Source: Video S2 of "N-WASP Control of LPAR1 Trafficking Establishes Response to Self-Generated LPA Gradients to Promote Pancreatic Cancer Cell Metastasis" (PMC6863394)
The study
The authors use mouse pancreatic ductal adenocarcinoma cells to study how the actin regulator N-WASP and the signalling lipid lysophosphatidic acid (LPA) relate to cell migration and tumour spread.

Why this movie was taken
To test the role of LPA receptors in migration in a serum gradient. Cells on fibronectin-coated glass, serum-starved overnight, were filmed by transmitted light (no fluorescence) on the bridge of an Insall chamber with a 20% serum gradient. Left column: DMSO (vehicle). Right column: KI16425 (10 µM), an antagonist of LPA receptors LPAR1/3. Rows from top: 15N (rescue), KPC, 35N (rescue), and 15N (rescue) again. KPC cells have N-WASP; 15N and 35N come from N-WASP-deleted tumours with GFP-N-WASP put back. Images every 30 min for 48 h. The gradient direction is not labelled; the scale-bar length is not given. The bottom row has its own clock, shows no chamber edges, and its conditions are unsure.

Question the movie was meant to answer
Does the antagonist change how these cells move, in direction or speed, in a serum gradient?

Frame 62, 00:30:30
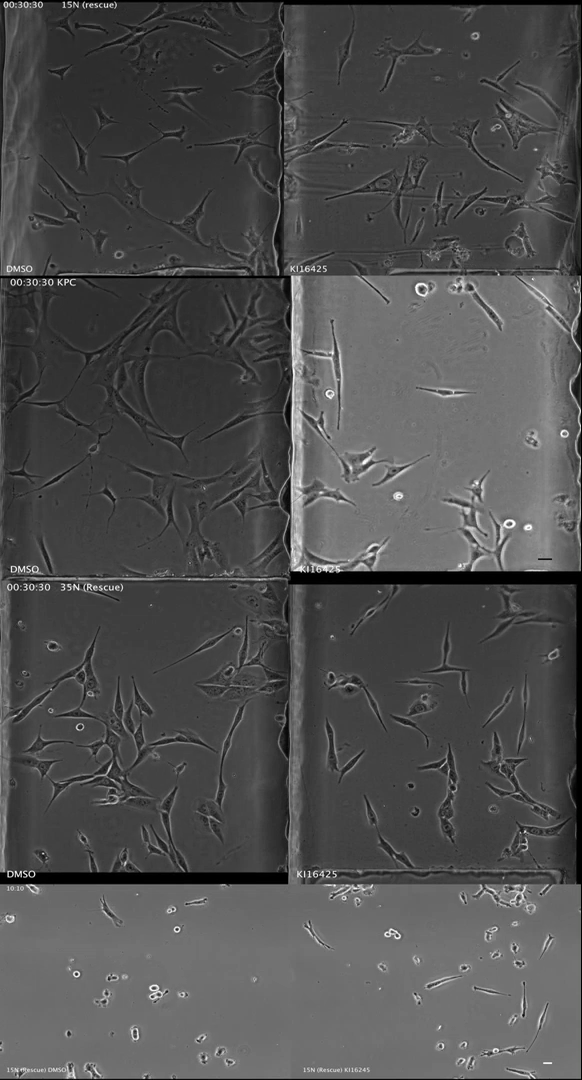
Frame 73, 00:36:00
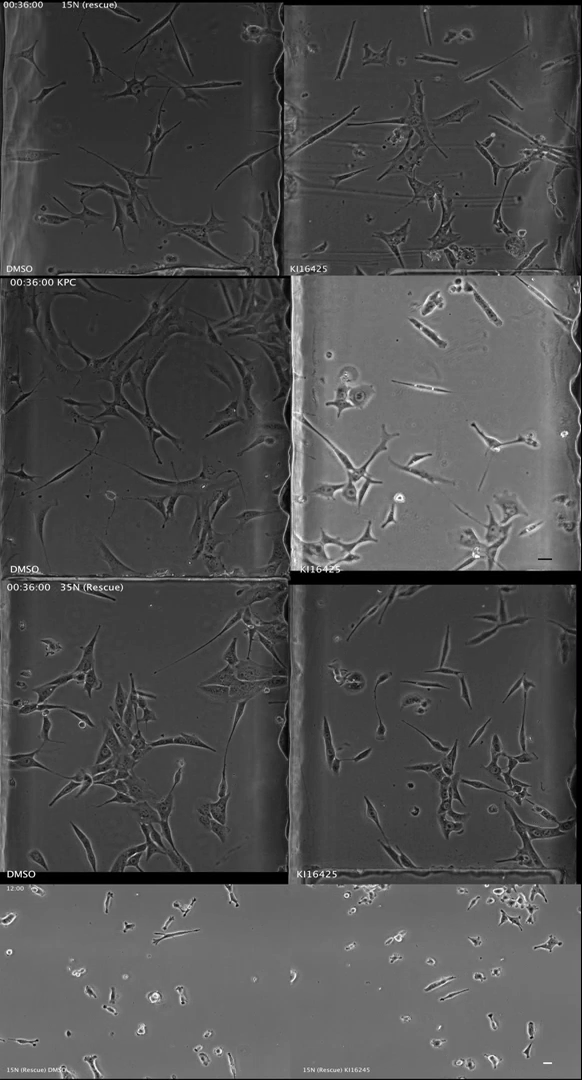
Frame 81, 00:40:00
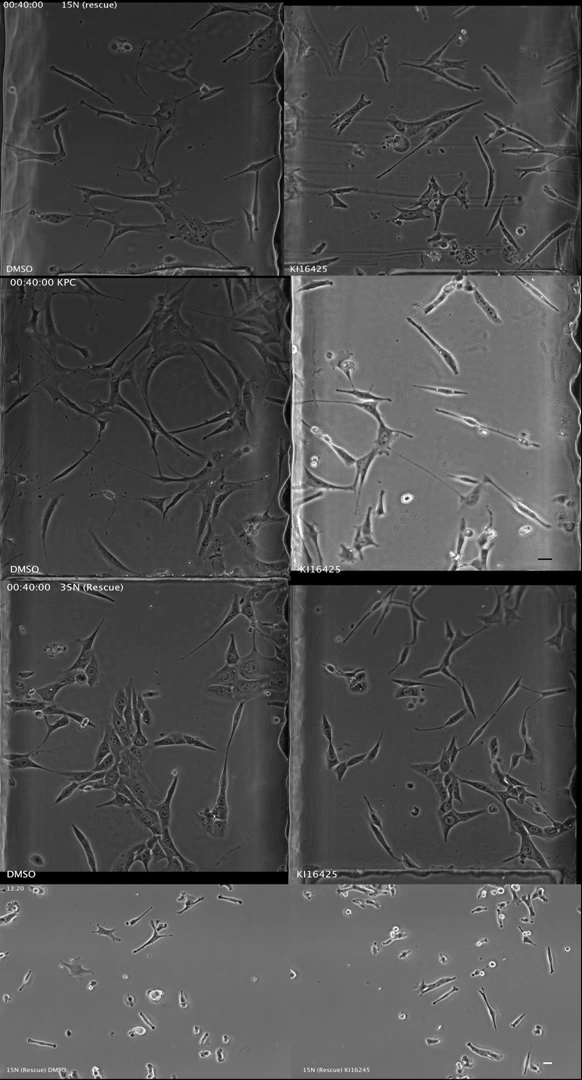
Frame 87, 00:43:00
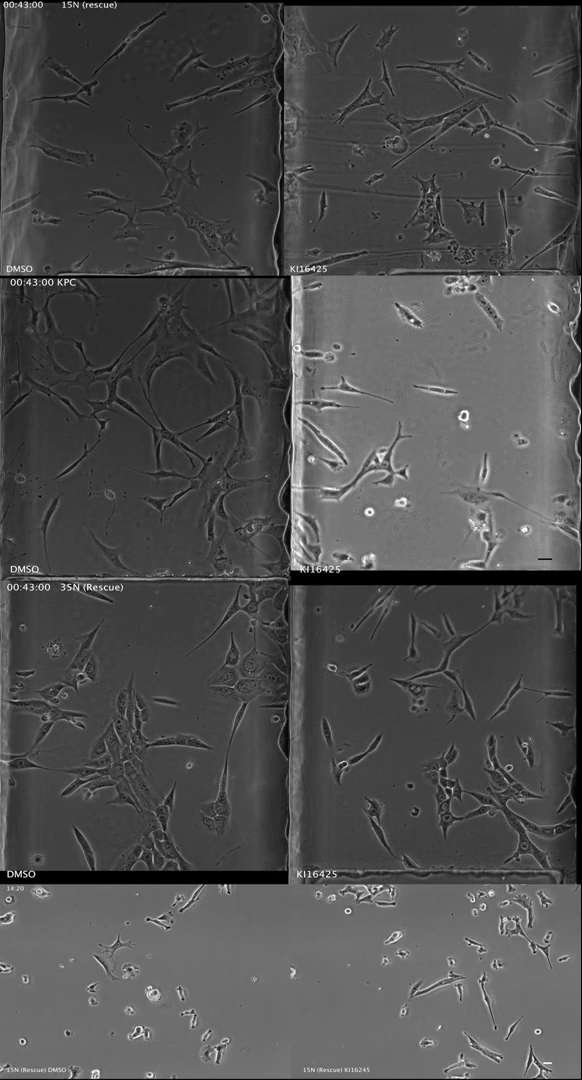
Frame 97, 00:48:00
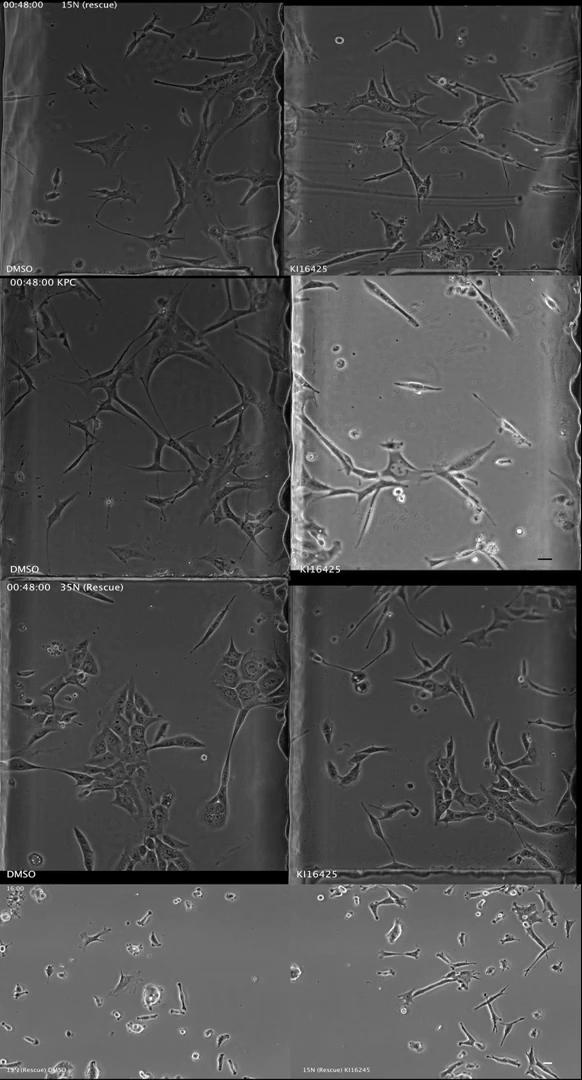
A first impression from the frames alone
Vehicle 15N cells crowd one bridge edge only late, after about 43 h, and antagonist-treated cells do not. Frames: vehicle 15N cells become denser toward one edge over the last five hours, and cells already on the bridge move that way; antagonist-treated 15N cells stay spread out. In vehicle KPC the edge-ward lean appears early and fades. Established: a diffusion chamber gradient is usually steepest early, and melanoma cells can make their own LPA gradient by breaking LPA down. Inference: a late, density-dependent heading that LPAR1/3 blockade removes fits a self-generated LPA gradient better than the imposed serum gradient alone. The gradient is unlabelled and there is one chamber per condition.

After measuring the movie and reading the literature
Late edge crowding is a second, unrepeated rise
In one control chamber pancreatic cancer cells do thicken at one edge in the last five hours, but the same edge was equally crowded a day earlier and three other control chambers of this cell line show no later rise in heading, so the movie gives no good evidence for a late self-made chemical gradient.

The tests that would decide the cause, single-cell tracks in replicate antagonist chambers, LPA measurements, density and uniform-serum controls, are missing here. What follows is about timing.

The first reader saw control 15N cells crowd one bridge edge only after 43 h, saw no such crowding with the LPA-receptor antagonist, and proposed a late self-made LPA gradient.

The late thickening is real in that one chamber: the right quarter went from 36% cell-covered to 50% between frames 84 and 95, the largest late gain among the chambers measured. But it is a second rise. The same quarter had reached 50% by 24.5 h, then thinned (visible). The antagonist chamber also ended denser on the right, and control KPC crowding rose and held. Cells enter from the right well and divide at the edge; tracked movement from mid-bridge covers about a third of the late gain.

For heading I followed local texture. Control 15N cells had no net heading on day one (0.01) and a rightward one on day two (0.27); antagonist-treated cells had neither. That difference held its sign in 5 of 5 settings and excluded zero in 4; it did not when only the middle of the bridge was used. It starts near 16-24 h, with no step at 43 h. So part of the reader's impression stands for this pair of chambers.

It does not repeat: 0 of 3 other 15N control chambers gained heading on day two, and one clearly lost it. Two of those three are weak tests, because I detect no overall heading in them. My method also finds rightward heading in all four LPAR1- or SNX18-depleted chambers measured, so it is blunt and cannot re-test the paper. 35N control cells do rise later. Heading was only faintly related to density.

I conclude, at about 65%, that the late crowding is variation in one small field laid over ordinary LPA-receptor-dependent steering. The steering, its loss with KI16425 and its explanation by LPA breakdown are the source paper's main claims, plotted from four experiments. In the text and figures I opened, heading is not plotted against time, and only cells present at the start were tracked. Delayed steering at high LPA, by saturation then breakdown, is already published for melanoma in the same chamber type. What is left as new is a day-two heading in 1 of 4 15N control chambers, cause untested.

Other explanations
(1) Late self-generated LPA gradient, density-dependent, after ~43 h (first reader): about 8%. For: PDAC cells deplete LPA over 12-60 h (Fig 2E,F); later heading absent with antagonist (1 chamber each); 35N vehicle rises later too. Against: no step at 43 h; crowding already at 24 h; 0 of 3 repeats; heading-density rho 0.12, p 0.045 uncorrected, and equally strong or stronger in KPC antagonist (0.15).
(2) Receptors saturated at first, heading from ~16-24 h as LPA is broken down: about 10%. For: delayed chemotaxis in melanoma at 10 uM LPA. Against: 0 of 3 other 15N controls; one heads right early and then stops. LPA not measured in these chambers.
(3) Entry, division and spreading, with no heading: about 12%. For: two thirds of the area gain is not mid-bridge flow; inner-half heading change includes zero. Against: late heading 0.25-0.27.
(4) Drift, display or mask artefact: about 5%. Drift ~0.3 px; crowding visible by eye. The bright band at the edge and touching cells could bias coverage.

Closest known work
Nearest: PMC5665449 (opened, passages). Same: Insall chambers, heading against time; at 10 uM LPA chemotaxis is initially negligible and increases over 24 h, explained by saturation and breakdown; rising directionality in uniform serum, absent with Ki16425. Differs: melanoma, 24 h, defined LPA, replicates. 
PMC6863394 (source, opened): same cells, drug and self-generated LPA explanation; no time course of heading found. 
PMC4196730 (opened, passages): density-dependent migration driven by LPA breakdown, blocked by 10 uM Ki16425; melanoma. 
PMC4794234 (opened, passages): depletion makes a dense leading wave and saturation delays it; Dictyostelium and models. 
PMC5824962, PMC5578429: seen in search only. 
Left as new: only that one 15N vehicle chamber gains heading on day two, which 0 of 3 other 15N controls repeat.

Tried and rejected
Late-only crowding: rejected (equal peak at ~24.5 h). KPC crowding that fades: rejected for density. Antagonist cells staying evenly spread: rejected (end index 0.22; +0.15 in the last 5.5 h). Step in heading at 43 h: none. Density-dependent heading: rho 0.12 in 15N vehicle, 0.05 KPC vehicle, 0.15 KPC antagonist. Drift rejected. 
Went against my reading: vehicle early-late heading difference positive in 5 of 5 settings; late gain largest of the measured chambers; 35N vehicle rises late; tracker shows rightward heading in 4 of 4 depleted chambers (siLPAR1 x2, LPAR1 CRISPR_2, siSNX18) and no detectable heading in 2 of 3 other 15N controls or in 35N vehicle overall (0.01), so it is a blunt instrument that cannot re-test the paper's result. 
Not analysed: bottom row (no edges, own clock), N-WASP CRISPR, 35G, LPAR1_3. Video S1 blank end frames were excluded.

